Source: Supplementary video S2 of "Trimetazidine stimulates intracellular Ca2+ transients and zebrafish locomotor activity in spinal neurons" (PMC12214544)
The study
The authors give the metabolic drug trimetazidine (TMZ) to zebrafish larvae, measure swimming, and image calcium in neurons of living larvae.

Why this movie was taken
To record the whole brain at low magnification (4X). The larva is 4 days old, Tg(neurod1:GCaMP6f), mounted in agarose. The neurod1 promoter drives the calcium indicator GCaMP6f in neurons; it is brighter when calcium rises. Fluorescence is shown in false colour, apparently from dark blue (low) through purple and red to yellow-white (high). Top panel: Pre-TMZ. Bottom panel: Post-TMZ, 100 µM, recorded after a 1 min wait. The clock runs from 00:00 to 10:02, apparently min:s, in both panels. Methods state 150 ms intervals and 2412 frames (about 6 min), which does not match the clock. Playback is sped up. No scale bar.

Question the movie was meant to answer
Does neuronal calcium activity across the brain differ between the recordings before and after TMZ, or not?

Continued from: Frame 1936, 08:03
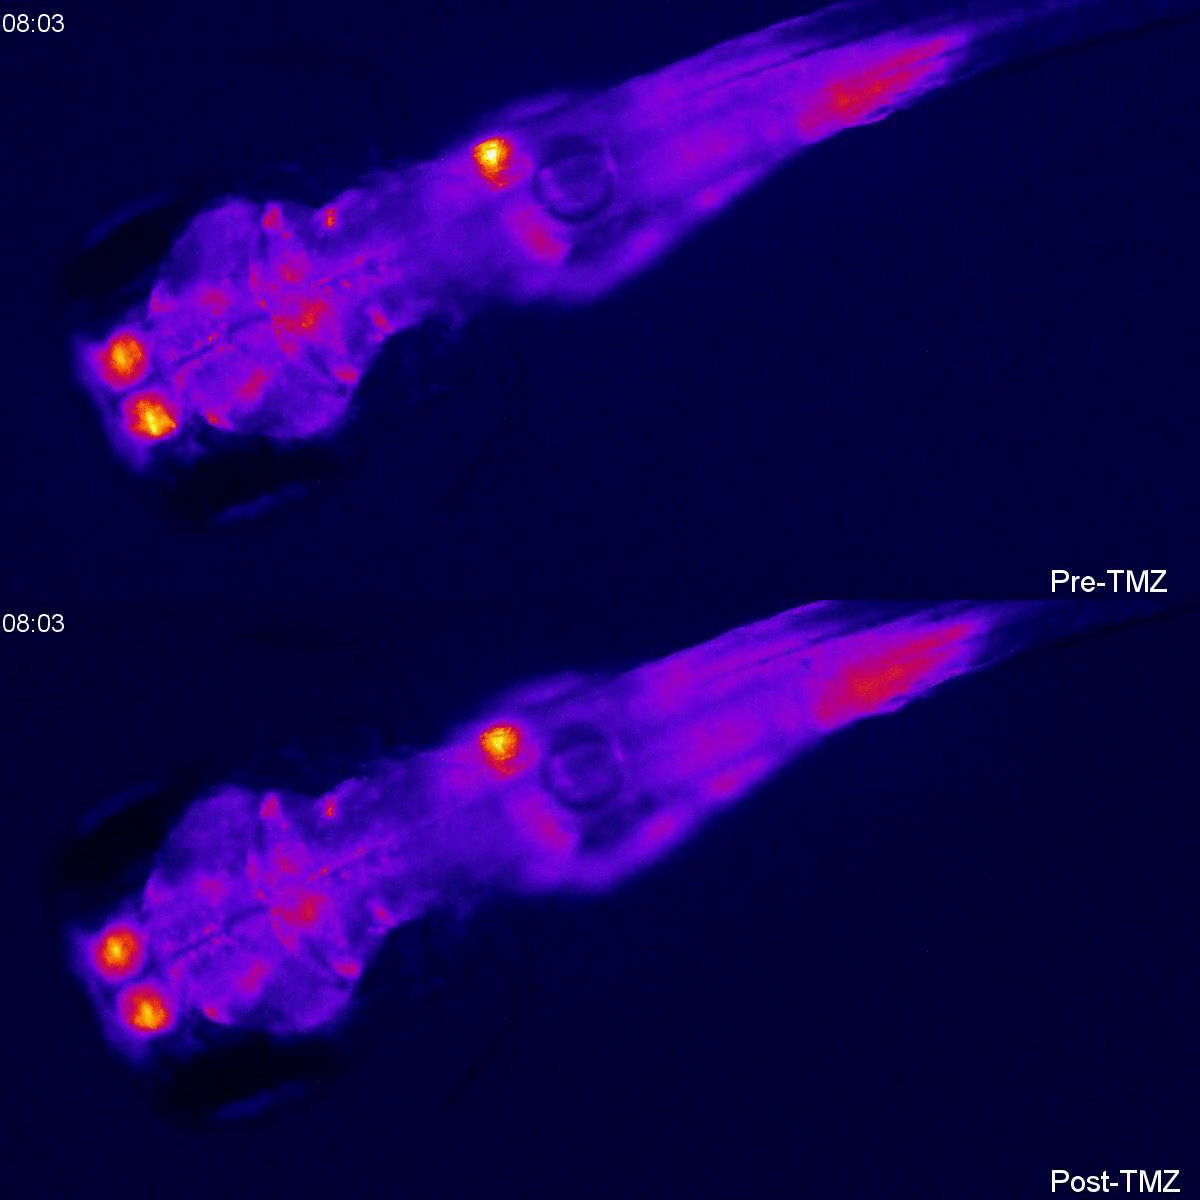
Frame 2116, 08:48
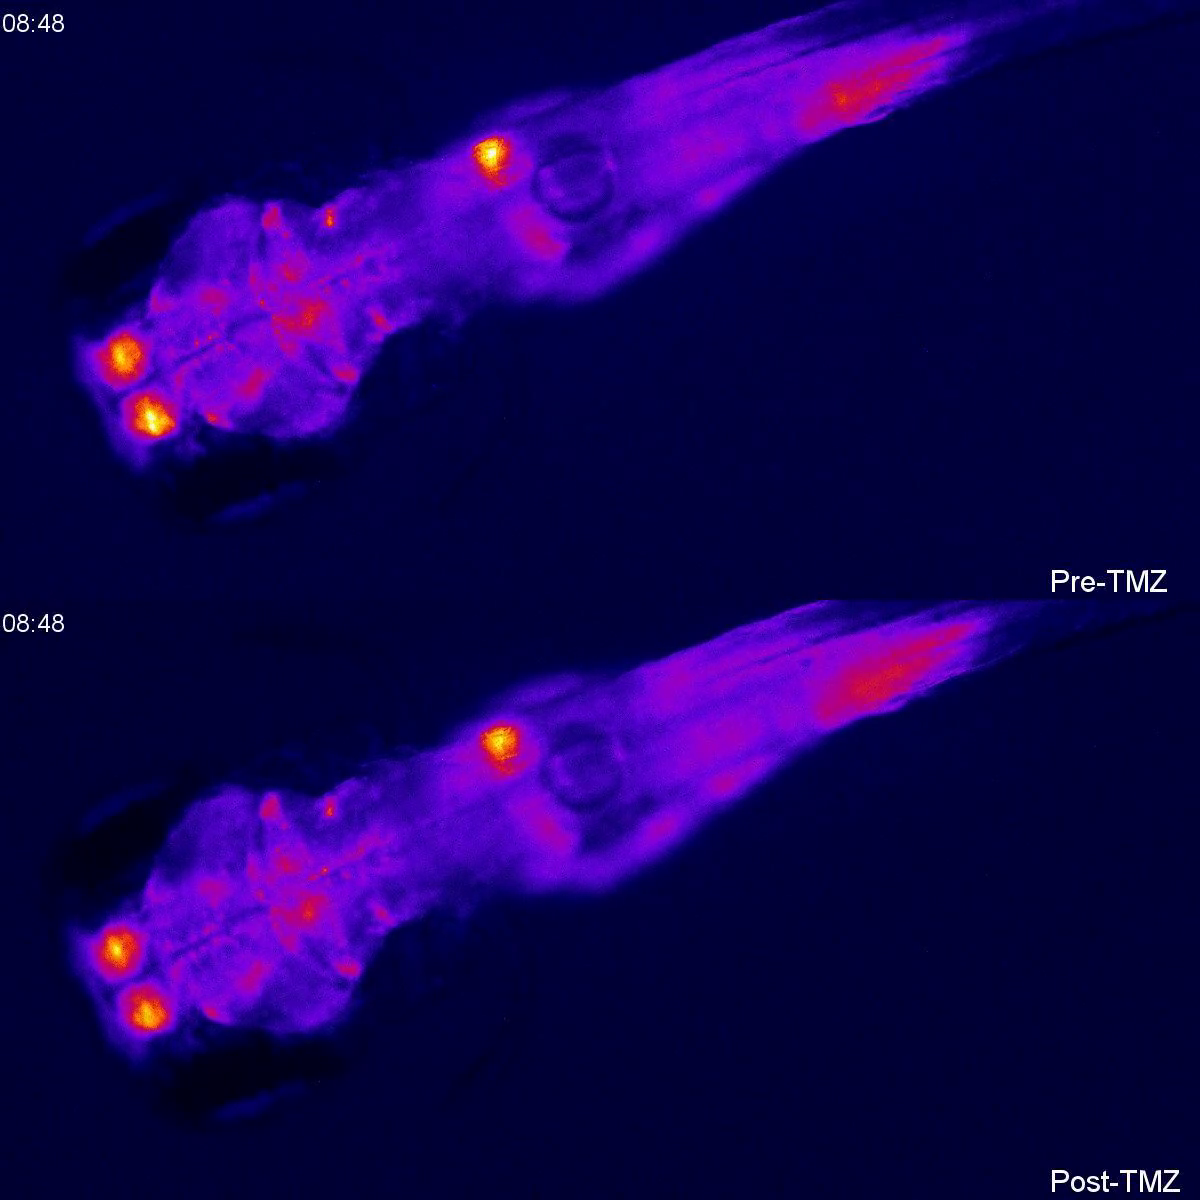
Post-TMZ, the right caudal hindbrain starts to fire at the very end of this interval. GCaMP6f there rises by about 11% at 08:47 and 18% at 08:48, with 5 to 8% in the left caudal hindbrain and the front lateral spots, and the swim bladder stays still. A build-up that begins on one side suggests a local group of neurons becoming active before the rest of the network.

Until then neurons in both recordings stay near their resting summed calcium. The hindbrain, rostral cord and probable cranial ganglia show no large joint rise, and the swim bladder and gut hold their positions, so there is no sign of a swim attempt.

Pre-TMZ, no large burst has occurred since 06:28. That pause of about 140 s lies within the earlier range of 44 to 196 s, so the untreated motor network can also stay quiet for minutes.

Pre-TMZ, a pinpoint near the forebrain midline is bright from 08:11 to about 08:21 and then fades; ten seconds of steady signal suits an active cell better than noise. The steady baseline after TMZ gives no hint of slow calcium build-up, as failing clearance might cause.

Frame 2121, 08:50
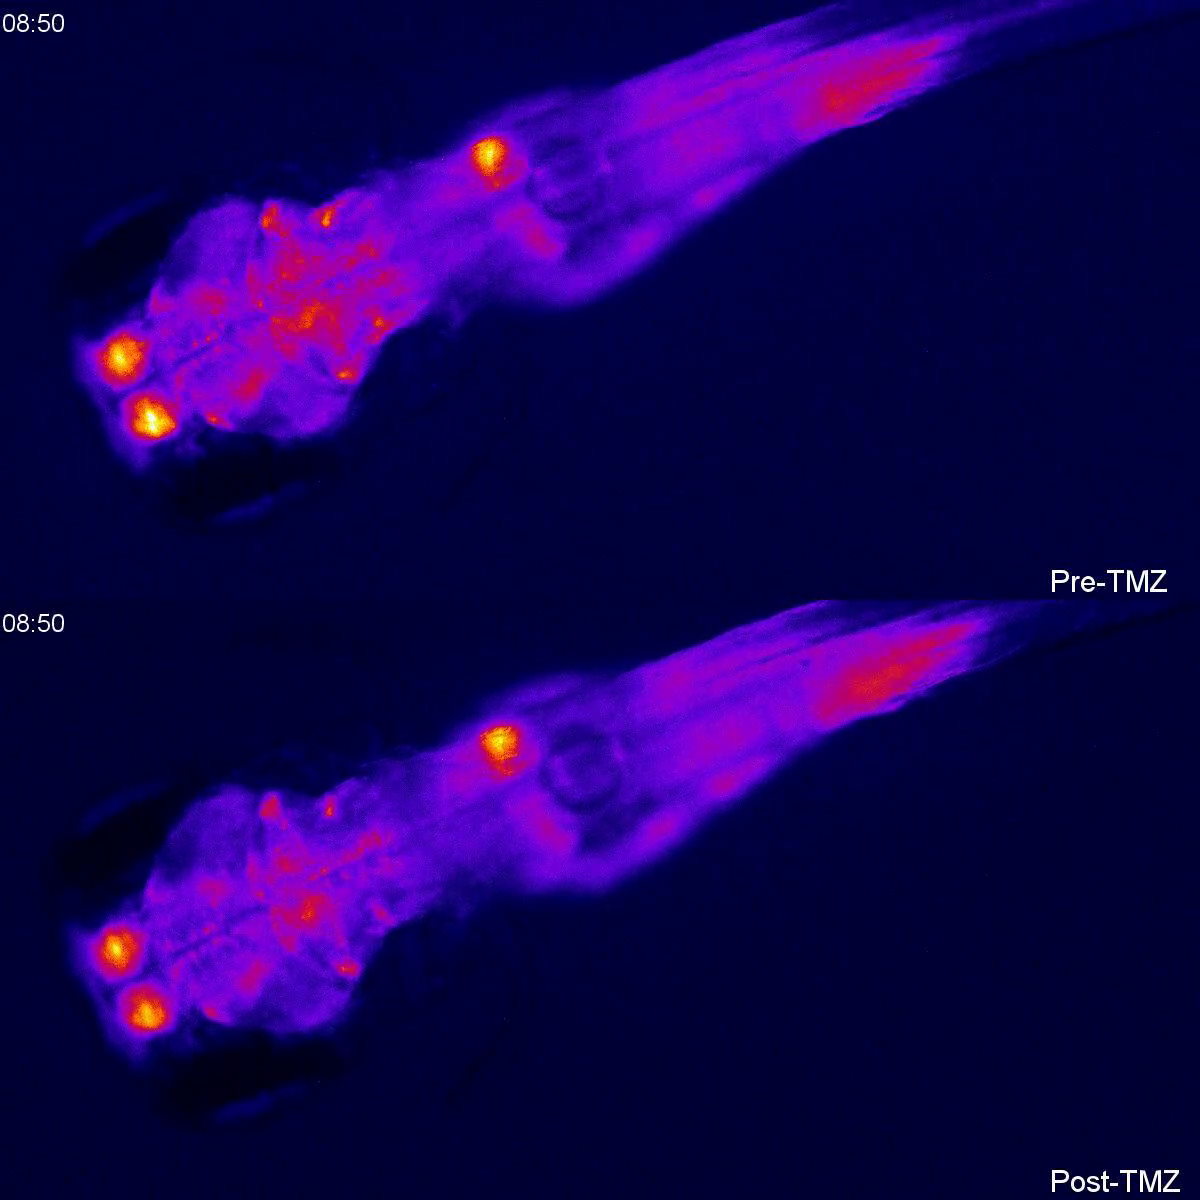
Pre-TMZ, the hindbrain neurons fire together in a fifth large burst, raising their calcium within about a second of rest. GCaMP6f gains about 35 to 55% on both sides of the midline and as much where the hindbrain meets the spinal cord, with about 13% in the central hindbrain patch. Both pairs of lateral spots, the probable cranial sensory ganglia, rise by about a third, while forebrain and tectum gain 11 to 14%. The swim bladder blurs and the posterior trunk shifts while the head stays fixed, so the command probably reaches the trunk muscles again as an attempted swim.

This burst ends a pause of about 141 s. With earlier pauses of 196, 44 and 81 s, the timing still looks irregular and spontaneous.

Post-TMZ, a sixth burst reaches its peak at the same clock time, by chance, since the recordings are separate. The right caudal hindbrain is up about 40%, the left about 18%, and the front lateral spots 15 to 18%. Activity that began on the right has now crossed to both sides. The rear lateral spots and the trunk do not visibly join in. The treated network can thus fire strongly on one side yet produce no movement that shows here.

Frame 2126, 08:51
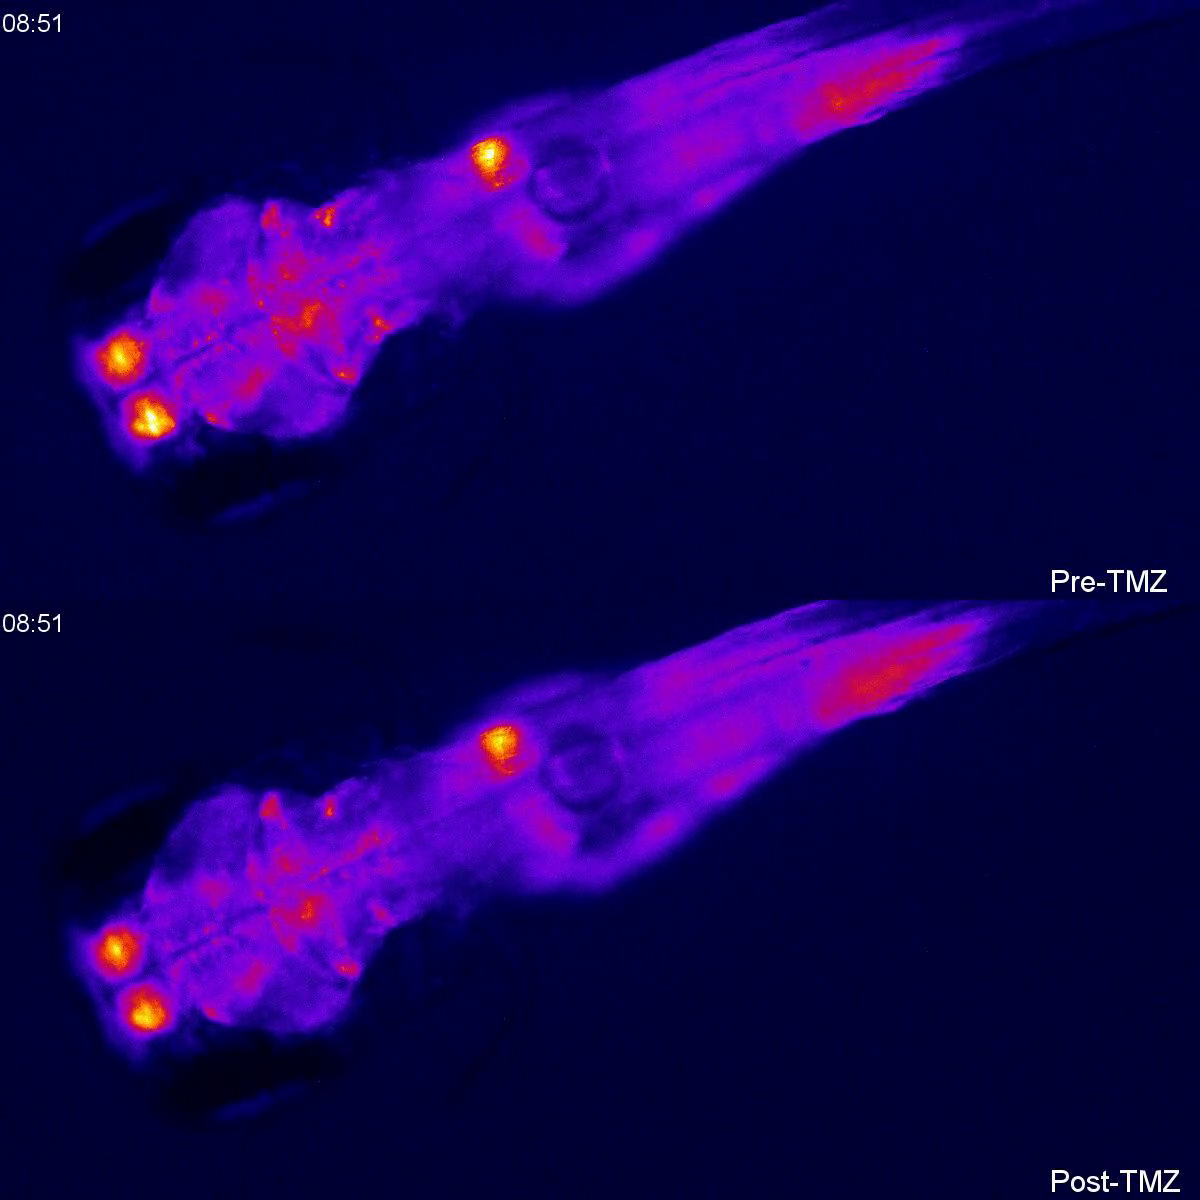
Pre-TMZ, the hindbrain neurons are already ending their fifth burst and clearing its calcium. Within about a second, the GCaMP6f rise on both sides of the midline, in the caudal hindbrain and in the rostral cord falls by half or more, while the central hindbrain patch keeps a modest excess. A drop this fast suggests that firing stopped almost at once, and the remainder is calcium still being cleared or a few cells firing on.

The probable sensory ganglia fade unequally: the front pair loses about half its rise while the rear pair keeps about 70%. The rear neurons may have fired longer, perhaps sensing the movement, or taken in more calcium; this does not show which group started the burst. The swim bladder is sharp again, so the body stopped moving before the calcium had fully cleared, as expected after a brief motor command.

Post-TMZ, the hindbrain burst does not fall in the same second. The right caudal hindbrain stays about 40% up, the left about 14%, and the front lateral spots hold, so those neurons are probably still firing. The rear pair gains only about 5% and the trunk stays still. Weaker, longer firing without movement contrasts with the sharp pre-TMZ volley.

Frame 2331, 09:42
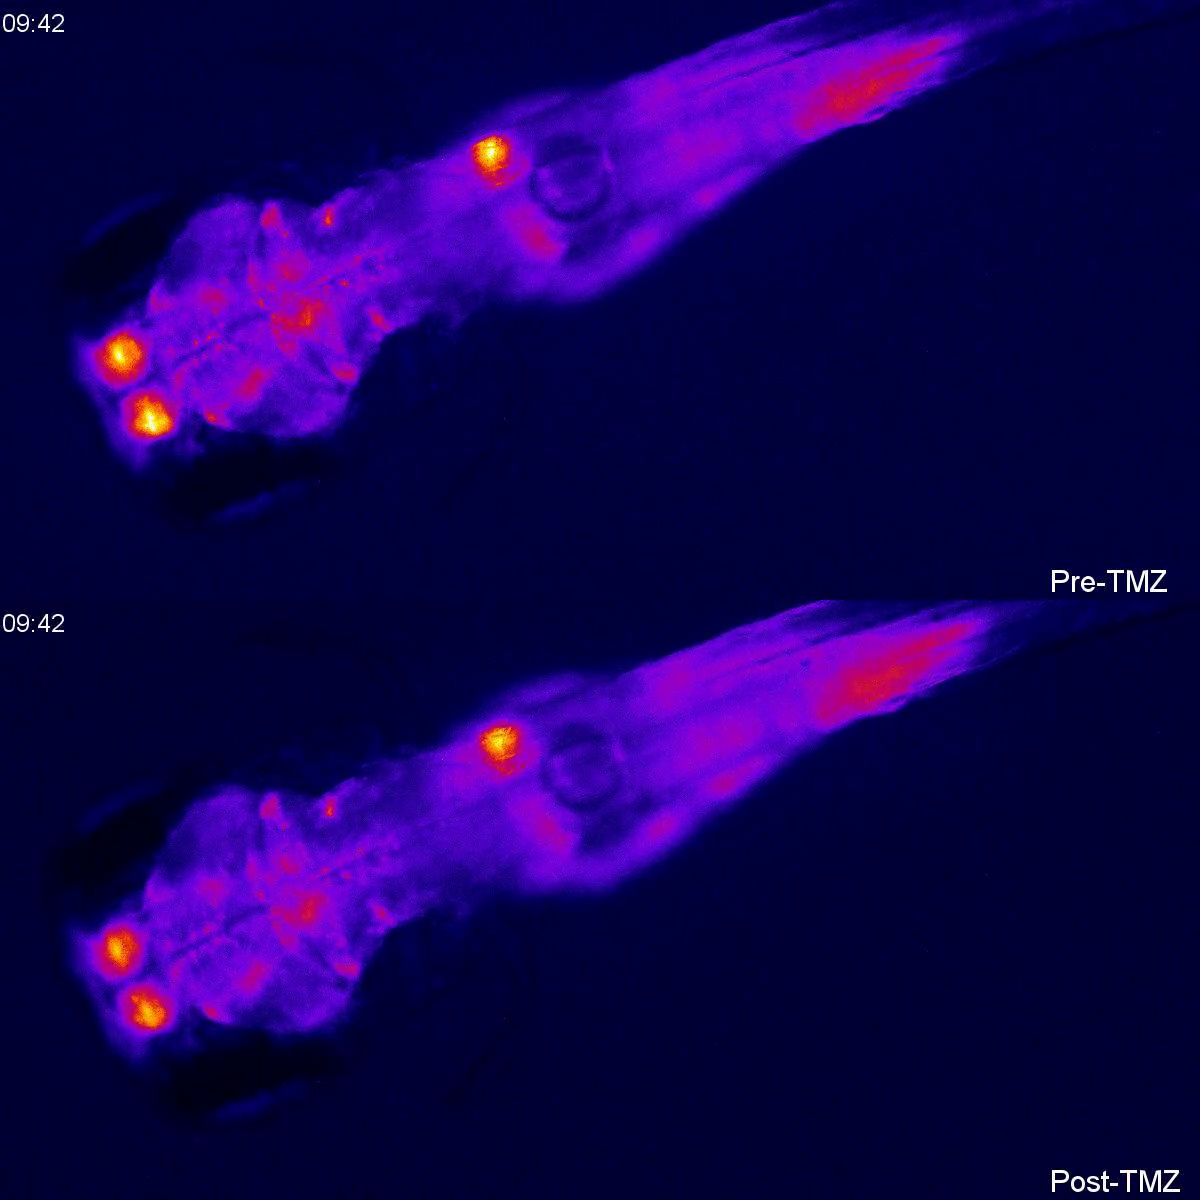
Both hindbrains end their bursts and clear the calcium. Post-TMZ, the right caudal hindbrain falls from 40% to 18% above rest by 08:52 and to about 7% by 08:55, the left side and front lateral spots recover alongside it, and the trunk has not moved. Removal over a few seconds after a burst that lasted longer than the pre-TMZ one shows no visible slowing of clearance.

Pre-TMZ, the hindbrain is within about 10% of rest by 08:57 and settles over the next half minute. The right rear lateral spot, probably a sensory ganglion, is back near rest by 08:57, but the left one flares again to about 13% and stays raised for some seconds, so its cells fired on, or fired again, after the motor network stopped. A pinpoint near the hindbrain midline around 09:00 fades afterwards, perhaps one cell firing or noise. The brain then rests to 09:42 with the trunk still.

No further population burst appears in either recording. The count stands at five large bursts before TMZ and six smaller ones after, so the hindbrain is recruited about as often; what is reduced is the size of each burst and the response of the rear ganglia and body.

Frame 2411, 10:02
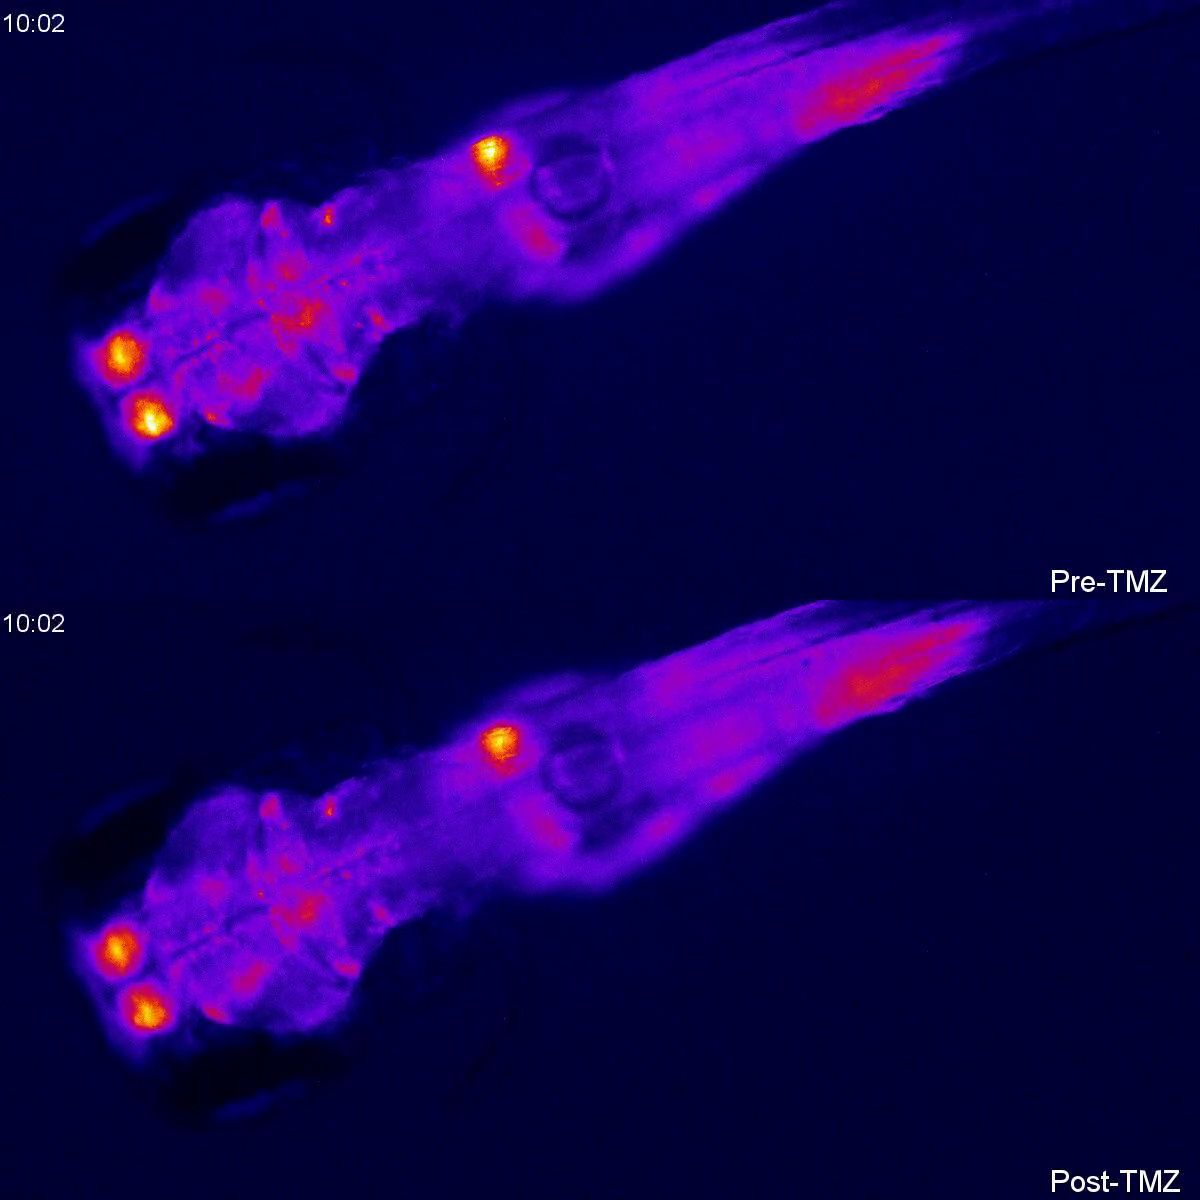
Neurons in both recordings stay at their resting summed calcium for the last 20 seconds. The hindbrain, rostral cord and probable sensory ganglia show no joint rise, and the swim bladder stays put, so there is no sign of a swim attempt. A slightly broader patch in the pre-TMZ left tectum at 10:02 is within flicker.

The pre-TMZ trunk now carries nearly the same posterior patch as the post-TMZ trunk. It brightened gradually by about half over the ten minutes while the larva drifted slowly, so posture, focus or gut fluorescence are likelier sources than the drug.

Overall, the resting pattern across the brain looks alike before and after TMZ. Hindbrain levels sank by only 6 to 8% in each recording, which bleaching or focus could explain. Population bursts were about equally frequent, five large ones before and six after. After TMZ they were smaller, often lasted longer, hardly engaged the rear ganglia, and moved the body little or not at all. That fits a motor network that still switches on but with fewer or less active cells, though one larva recorded in sequence cannot separate TMZ from time, fatigue or habituation.

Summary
Neurons of this larva admit calcium when they fire, brightening GCaMP6f, then pump it out. At 4X each region pools many cells, so sparse firing is largely hidden and synchronous firing stands out. In both recordings the brain mostly rests. Pre-TMZ, the hindbrain breaks this rest in five large bursts, at 01:07, 04:23, 05:07, 06:28 and 08:50. Within about a second, calcium rises 30 to 55% on both sides of the midline and where the hindbrain meets the spinal cord, and lateral spots that are probably cranial sensory ganglia join in. Forebrain and tectum gain only about 10%. The swim bladder jolts each time while the head stays fixed, so these are probably swim attempts. Post-TMZ, six smaller bursts occur, at 01:30, 02:21, 03:37, 06:45, 07:13 and 08:49. Most raise the caudal hindbrain by 13 to 29%; the last reaches 40% on the right side only. Several hold for three to four seconds, the rear lateral spots gain at most about 7%, and the body moves little or not at all. The hindbrain is near rest within about ten seconds in both recordings. Both brains end at rest at 10:02.

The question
Yes in burst strength, not in burst number. Resting patterns look alike, with a slow fall of 6 to 8% in the hindbrain in each recording that bleaching or focus could explain. Five large bursts before and six after means recruitment was no rarer. Averaged over the hindbrain, bursts peaked at 32 to 45% before and 12 to 26% after, and the rear lateral spots fell from 22 to 92% to almost nothing. Comparing 05:07 pre-TMZ with 07:13 post-TMZ shows this best. Decay after the 07:13 burst was about as fast as before, so there is no sign of failing calcium clearance. Sizes are estimated from the displayed false colour. This is one larva recorded in sequence without a vehicle control, so time, fatigue or handling could explain the change. The study's closer hindbrain recording does show fewer bursts after TMZ (about 22 before, 7 after), so the unchanged number here may not be general.

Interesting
1. The rear lateral spots rise only in the bursts that visibly jolt the body, and stay bright for up to half a minute after 04:23. That favours movement feedback over a trigger, but weaker hindbrain drive after TMZ could explain it equally well. In tadpoles, motor commands damp lateral-line afferents during swimming [PMC4569702], so strong activation of a lateral-line ganglion would be notable. Co-activation is fairly certain; identity and order are not. Ganglion markers and faster imaging in paralysed larvae with motor-nerve recording would separate feedback from trigger.

2. The network can be recruited in part. Pre-TMZ the right caudal hindbrain fires alone several times in the first minute and again at 03:27 without movement, and the post-TMZ burst at 08:47 begins on the right before reaching both sides. A swim may need both sides to cross a threshold. I am confident in the one-sided signals, less so in the cells. Light-sheet imaging with labelled reticulospinal neurons, and one-sided ablation, would test this.

3. The posterior trunk patch brightens steadily pre-TMZ, by about half, while the larva drifts, and stays almost constant post-TMZ, so the drug did not cause it. Posture or focus is the likeliest source, with gut fluorescence or sustained calcium possible. A calcium-insensitive second fluorophore and optical sectioning would distinguish these.

